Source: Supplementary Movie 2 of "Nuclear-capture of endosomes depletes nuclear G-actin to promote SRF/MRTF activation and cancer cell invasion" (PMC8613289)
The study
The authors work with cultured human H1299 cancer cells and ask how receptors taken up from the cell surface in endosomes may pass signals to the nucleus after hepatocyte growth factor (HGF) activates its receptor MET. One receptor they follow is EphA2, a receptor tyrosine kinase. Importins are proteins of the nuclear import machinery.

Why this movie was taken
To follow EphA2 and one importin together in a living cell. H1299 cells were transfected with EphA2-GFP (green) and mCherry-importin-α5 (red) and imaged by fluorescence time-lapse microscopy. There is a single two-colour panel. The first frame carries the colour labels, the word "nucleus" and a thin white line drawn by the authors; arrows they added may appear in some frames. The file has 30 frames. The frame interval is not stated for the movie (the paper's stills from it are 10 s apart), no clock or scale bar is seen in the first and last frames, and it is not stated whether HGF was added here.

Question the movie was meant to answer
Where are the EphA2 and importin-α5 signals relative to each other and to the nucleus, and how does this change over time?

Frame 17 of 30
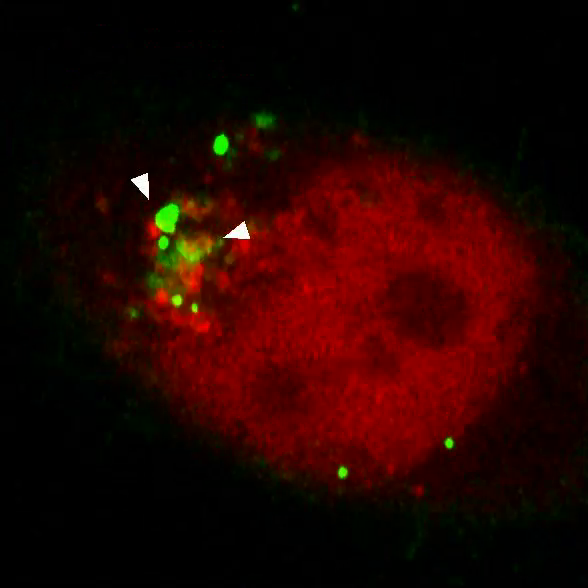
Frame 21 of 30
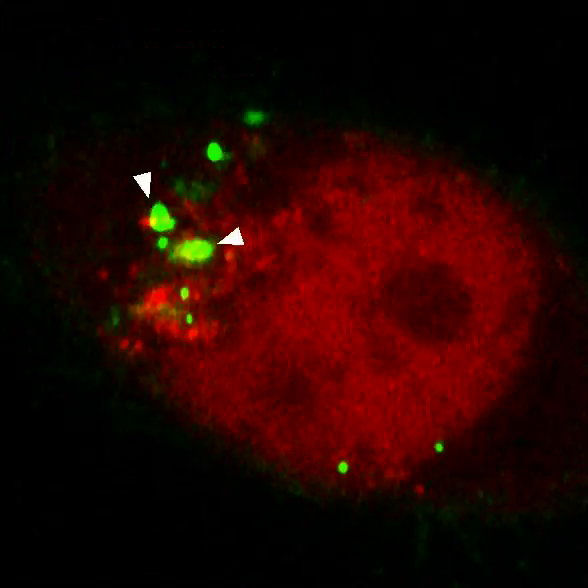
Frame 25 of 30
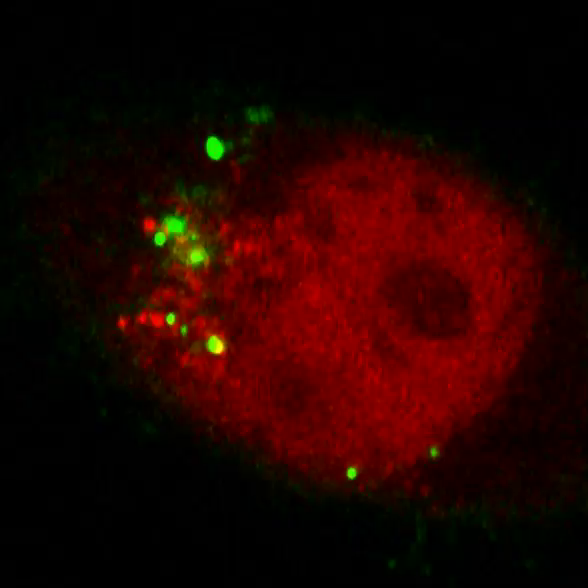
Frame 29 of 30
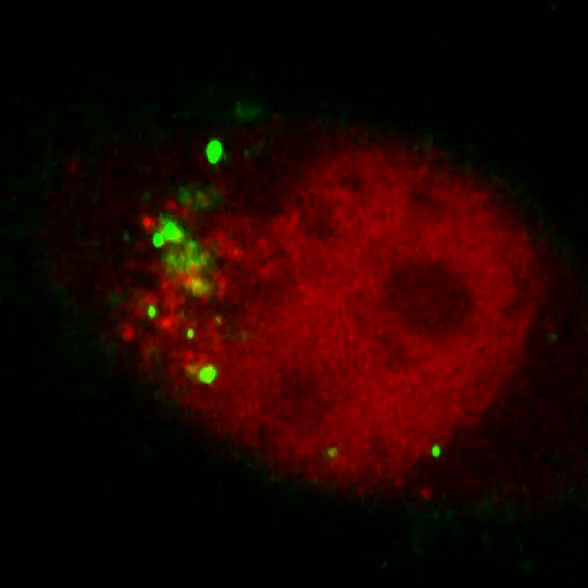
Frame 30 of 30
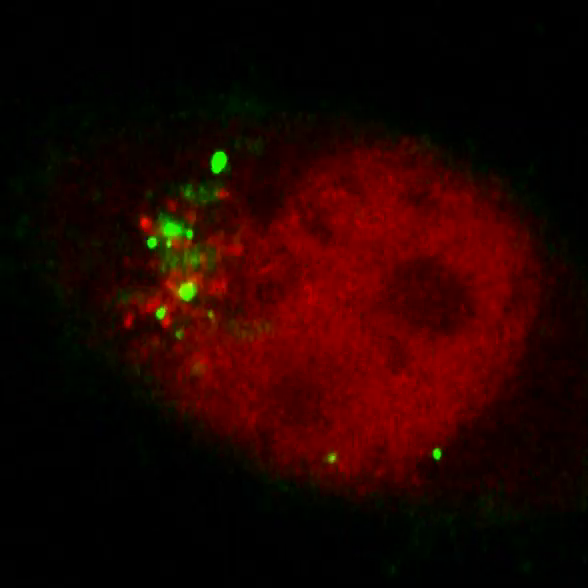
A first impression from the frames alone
A large EphA2 body occupies two sites alternately, reaches farther on its second visit, and loses its importin-α5. Seen: a large body is at the outward site in 23-24, at the nuclear-side site in 25, outward again in 26, and over the nuclear margin in 27-29. The two sites are never both filled by a large body. The second nuclear-side position is farther along than the first. Importin-α5 is strong in 23-25, becomes a patch below the body in 26, and is weak in 27-28. Faint mixed traces appear near the vacated nuclear-side sites in 26 and 30. Inference: strict alternation supports one endosome making quick return runs, and importin-α5 may be left behind at the outward site. This would be an encounter-and-release cycle rather than carriage inward. Alternating focus of two bodies is possible.

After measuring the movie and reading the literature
Do EphA2 endosomes drop importin near the nucleus?
In one cell, a large EphA2 endosome appears by turns at two places about 3-4 micrometres apart and lacks importin by the end, but the movie cannot show whether this is one endosome shuttling or two slipping in and out of focus, and the importin signal mostly follows place.

The tests that would settle this, 3D or faster imaging of one marked endosome, cannot be run on this file. The event is one sequence of three switches in one cell.

What is seen: a large EphA2 body is outward in frames 23-24, nuclear-side in 25, outward in 26, and farther over the nuclear margin in 27-29. Only one large body occupies the area in 7 of 7 frames at all five thresholds. Its red is high in 23-25, displaced beside it in 26 and near background in 27-28. Drift and bleaching do not explain this.

What is inferred: the paper's stills match frames 1, 10, 20 and 30, giving about one frame per second. A single endosome would then have made successive jumps of about 2.8, 2.9 and 4.1 micrometres, reversing each time. Links under 30 px elsewhere stay at or below 1.2 micrometres per second, but that limit hides faster moves. Endosome bursts up to 8 micrometres per second are published, so one shuttling endosome stays possible. Against it, bodies and dots pop in and out between frames elsewhere, body area sorts by site rather than time, and a diffuse blob appears over the nucleus just when the nuclear-side body is missing. I lean to two bodies, about 55% against 40%.

The importin change does not require release. Across 24 detections of large bodies whose place could also be read without green, body red matched red at the empty place, with a median difference of 2 grey levels and a rank correlation of 0.89; brighter and dimmer regions account for part of that. The first nuclear-side site was red before, during and after the visit, and the far site never was. Against this, outward-site red rose when the body settled in 23 and dropped in 26 when a body returned, so the importin structures are not simply fixed. Whether any importin was bound to the endosome is untested. The proposed leftovers are at least partly a separate dim blob visible beside the body in 25 and 28.

The paper reports only contact. Its figure skips frames 21-29, and its arrowed 30 s body is a different one. Movie 3 showed no clear round trip by eye. Largely stationary or fluctuating importin-a5 puncta, static nuclear-envelope endosomes and fast endosome bursts are already in print. What is left as new is this single, ambiguous sequence.

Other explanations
(1) One endosome making quick return runs, about 40%. For: never two large bodies at once (7 of 7 frames), similar integrated green, Rab5 endosome segments up to about 8 um/s in print (PMC3167862). Against: three successive jumps of 2.8-4.1 um with reversal and no smear in 25-27; site-linked size. About 5% remains for other causes.
(2) Importin released by the endosome at the outward site, about 10% (a sub-case of 1). For: red patch beside the body in 26, body red near background in 27-28, outward-site red lower in 26 than in 25. Against: in 25 the nuclear-side body is as red as ever, that site was already red (151-172 in 22-24) and stayed so (168 in 26), and the outward site was red in 25 without a large body. Release needs one tracked body, which is untested.
(3) Sequential channel acquisition displacing red from green, about 10% for the frame-26 offset; acquisition order is not stated in the passages read.
(4) Saturation or chroma coding: dark red rims around green bodies are seen, so small red differences are unsafe; a fall of about 30k to near 0 at similar green seems too large (inference).
(5) Bleaching: rejected (nuclear red 113 to 109).

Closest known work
Nearest: PMC8613289 (source, opened): same movie; reports contact. Left over: the alternation and later lack of importin in frames 23-29.
PMC11982482 (opened, passages): importin-a5/KPNA1 puncta in axons are largely stationary or fluctuate bidirectionally and partly co-migrate with endosome/lysosome factors; differs in cell type, no EphA2, nothing on release near a nucleus in the passages read.
PMC4579783 (opened, passages): nuclear envelope-associated endosomes are largely static, a few cross over the nucleus rapidly before stopping; different cargo, no importin in the passages read.
PMC3167862 (opened, passages): Rab5 endosomes make fast bursts and occasionally reverse.
PMC10662051 (not opened, abstract opening): vesicles with opposing motors show runs, pauses, reversals.
PMC13521514 (not opened, abstract opening): EPHA2 and nuclear-captured endosomes.

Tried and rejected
Drift, bleaching and duplicated frames as causes: rejected. Thresholding as the cause of the alternation: rejected (5 of 5 thresholds). Integrated green cannot separate one body from two (saturated cores, satellites inside the disc). Sigma (outward 6.0-6.3, nuclear-side 5.1-5.7) agrees with two bodies but may be inflated by satellites. The series printed as 'red excess' in a check is raw mean red and is used only as such. Faint trace as a vacated-site remnant: rejected for 25 and 28. Movie 3 gave spot lists but no tracks. Movies 4-7 not opened: no importin label.

